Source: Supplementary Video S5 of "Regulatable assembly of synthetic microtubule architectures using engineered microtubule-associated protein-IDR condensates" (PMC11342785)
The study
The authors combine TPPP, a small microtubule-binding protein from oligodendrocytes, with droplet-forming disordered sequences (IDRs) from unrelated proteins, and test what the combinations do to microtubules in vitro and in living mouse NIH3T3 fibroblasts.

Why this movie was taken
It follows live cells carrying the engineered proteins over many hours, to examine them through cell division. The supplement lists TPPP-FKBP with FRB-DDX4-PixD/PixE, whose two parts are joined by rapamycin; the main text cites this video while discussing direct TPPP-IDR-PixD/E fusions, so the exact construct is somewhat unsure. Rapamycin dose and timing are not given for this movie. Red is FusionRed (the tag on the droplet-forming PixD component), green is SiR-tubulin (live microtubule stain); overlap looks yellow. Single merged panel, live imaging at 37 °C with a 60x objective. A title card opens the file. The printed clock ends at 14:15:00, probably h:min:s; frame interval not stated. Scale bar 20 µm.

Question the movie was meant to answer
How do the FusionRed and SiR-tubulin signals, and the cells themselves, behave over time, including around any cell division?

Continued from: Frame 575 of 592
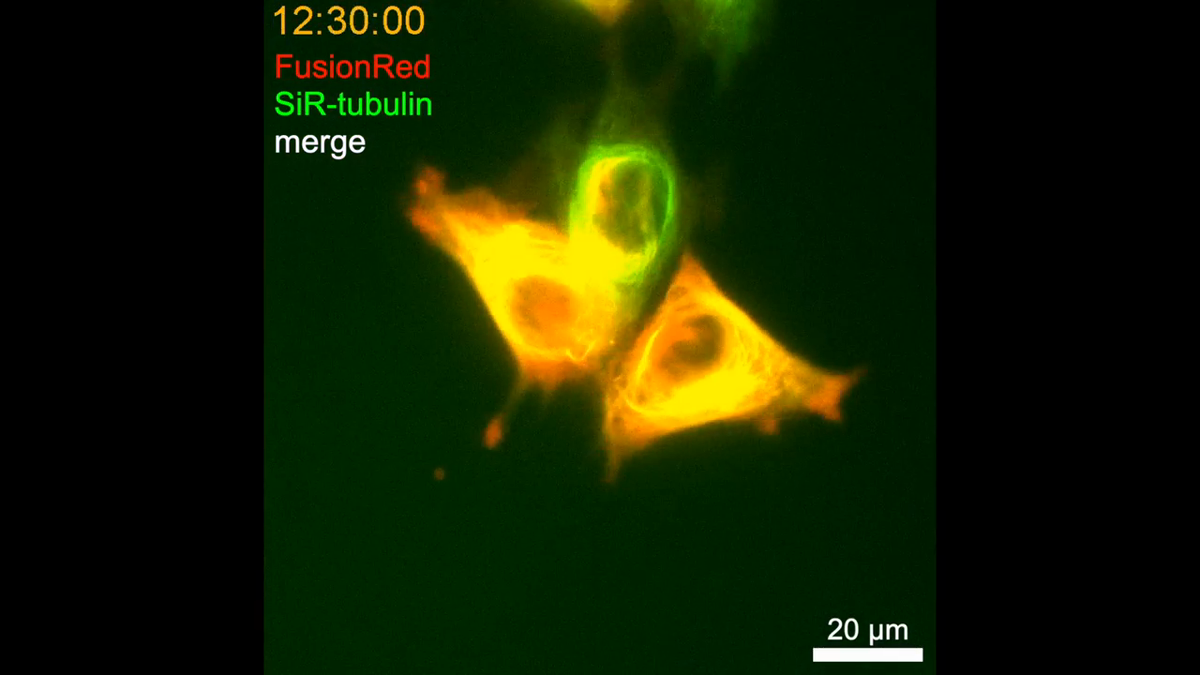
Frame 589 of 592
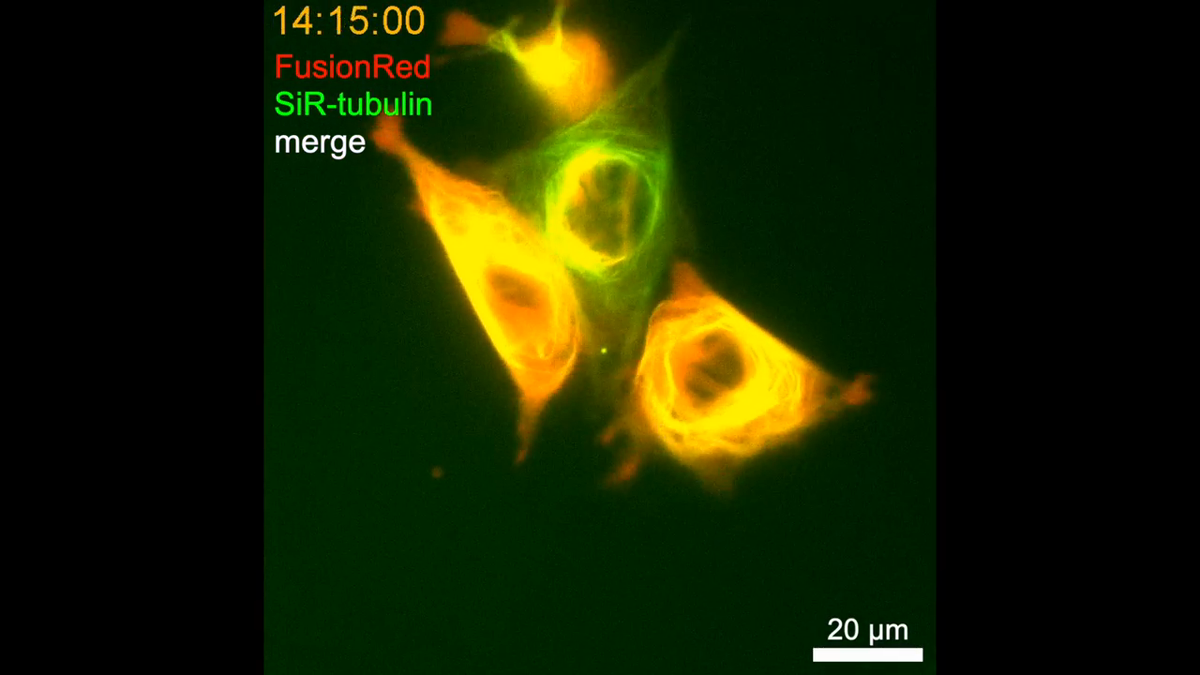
The sister daughters finish separating and settle into interphase, leaving a gap of about 11 µm by 14:15. The tiny dot stays between them, shifting a few micrometres back and forth rather than travelling with either one, and carries both SiR-tubulin and FusionRed. Its size and mixed signal resemble the first division's remnant, so the midbody reading is stronger, although the nearby daughter's spread edge now lies beneath or around it and may hold it.

One sister keeps the short coated strand facing the old contact, almost three hours after separation, but it folds from a tick into a small hairpin. If this is the severed arm, it is durable yet bendable, probably buckled by motors or cell movement. The other sister's rod becomes hard to distinguish from bundles that close into a ring around the nucleus, so merging is likelier than proven loss.

The nearby daughter respreads, showing that its contraction was reversible. FusionRed coats its innermost perinuclear filaments, while outer ones remain largely bare, supporting preferential crosslinking of dense, stable microtubules when the protein is limited. Bundling therefore remains compatible with division and motility, but inheritance of the interphase cage through mitotic rounding is not shown.

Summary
TPPP links the FusionRed-tagged PixD component to microtubules, probably crosslinking them through many weak contacts. In both recordings, foci and diffuse protein gave way to coated perinuclear bundles, by 0:45 in the first and about 1:00 in the second. More protein then joined, through recruitment or expression.

The first fibroblast rounded between 5:00 and 5:15 and furrowed by 6:00. At 6:15 its daughters held only fine, faintly coated microtubules plus the central spindle; thick bundles were back by 7:00. Their bridge microtubules parted at about 9:00, leaving coated rods in both. They spread, migrated and kept bundled arrays to the end, near 14:45.

In the second recording, a weakly expressing neighbour divided between 2:15 and 2:45; its bridge parted by 5:00 and one arm recoiled to a daughter's nuclear edge, where it stayed for hours. The heavily coated central cell rounded by 9:00 and had made two separate daughters by 11:30, each with one nuclear region within a coated array. Bundling therefore did not block division, repolarisation or motility.

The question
The movie answers this partly. It shows clearly that FusionRed moves onto SiR-tubulin-stained microtubules (frames 91–165, 409–483), that heavily bundled cells divide, and that both daughters carry coated bundles afterwards (271, 369, 589). Bundles assembled in the bridge are visibly passed on in two divisions (297–331, 507–515).

It does not show that interphase bundles survive mitosis and are shared out, as the title card could be read. In the first division, dismantling and rebuilding fits better, because the cage was missing from flattened daughters 15 minutes after furrowing. It also fits TPPP's release from microtubules in mitotic NRK cells (PMC7072251). The third division was too saturated to judge. In the study's companion movie with the TPPP core alone (S8), foci persisted for over 16 hours without comparable bundles, so the hub and dye are not enough. With three divisions and no untreated control here, timing and division success cannot be compared with normal cells.

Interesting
First, the midbody centre keeps SiR-tubulin while FusionRed is depleted: almost absent in the second bridge and lowered in the first, where saturated arms hide the depth. Later dot-like remnants carry both signals, so exclusion may not last. A dense PRC1-rich matrix could exclude the condensate or outcompete TPPP. I am confident of the pattern, not the cause. Imaging PRC1 alongside TPPP alone, PixD alone and a small TPPP tag would separate these.

Second, severed bridge arms outlast the microtubule cut, probably by over 3 hours in the first division and 6 hours in the second recording. They could be a stable microtubule legacy that seeds new bundles. Persistence is fairly sure, seeding a guess. Photoconverting bridge tubulin, with a dye-free tubulin reporter and TPPP-free controls, would test both.

Third, in the weakly expressing daughter and its probable sister, FusionRed coats inner perinuclear filaments and leaves outer ones nearly bare (7:00–14:15). Limited protein may favour stable or closely packed microtubules. The pattern is clear, though thickness may contribute. Acetylated-tubulin staining, confocal imaging and graded expression would test this.

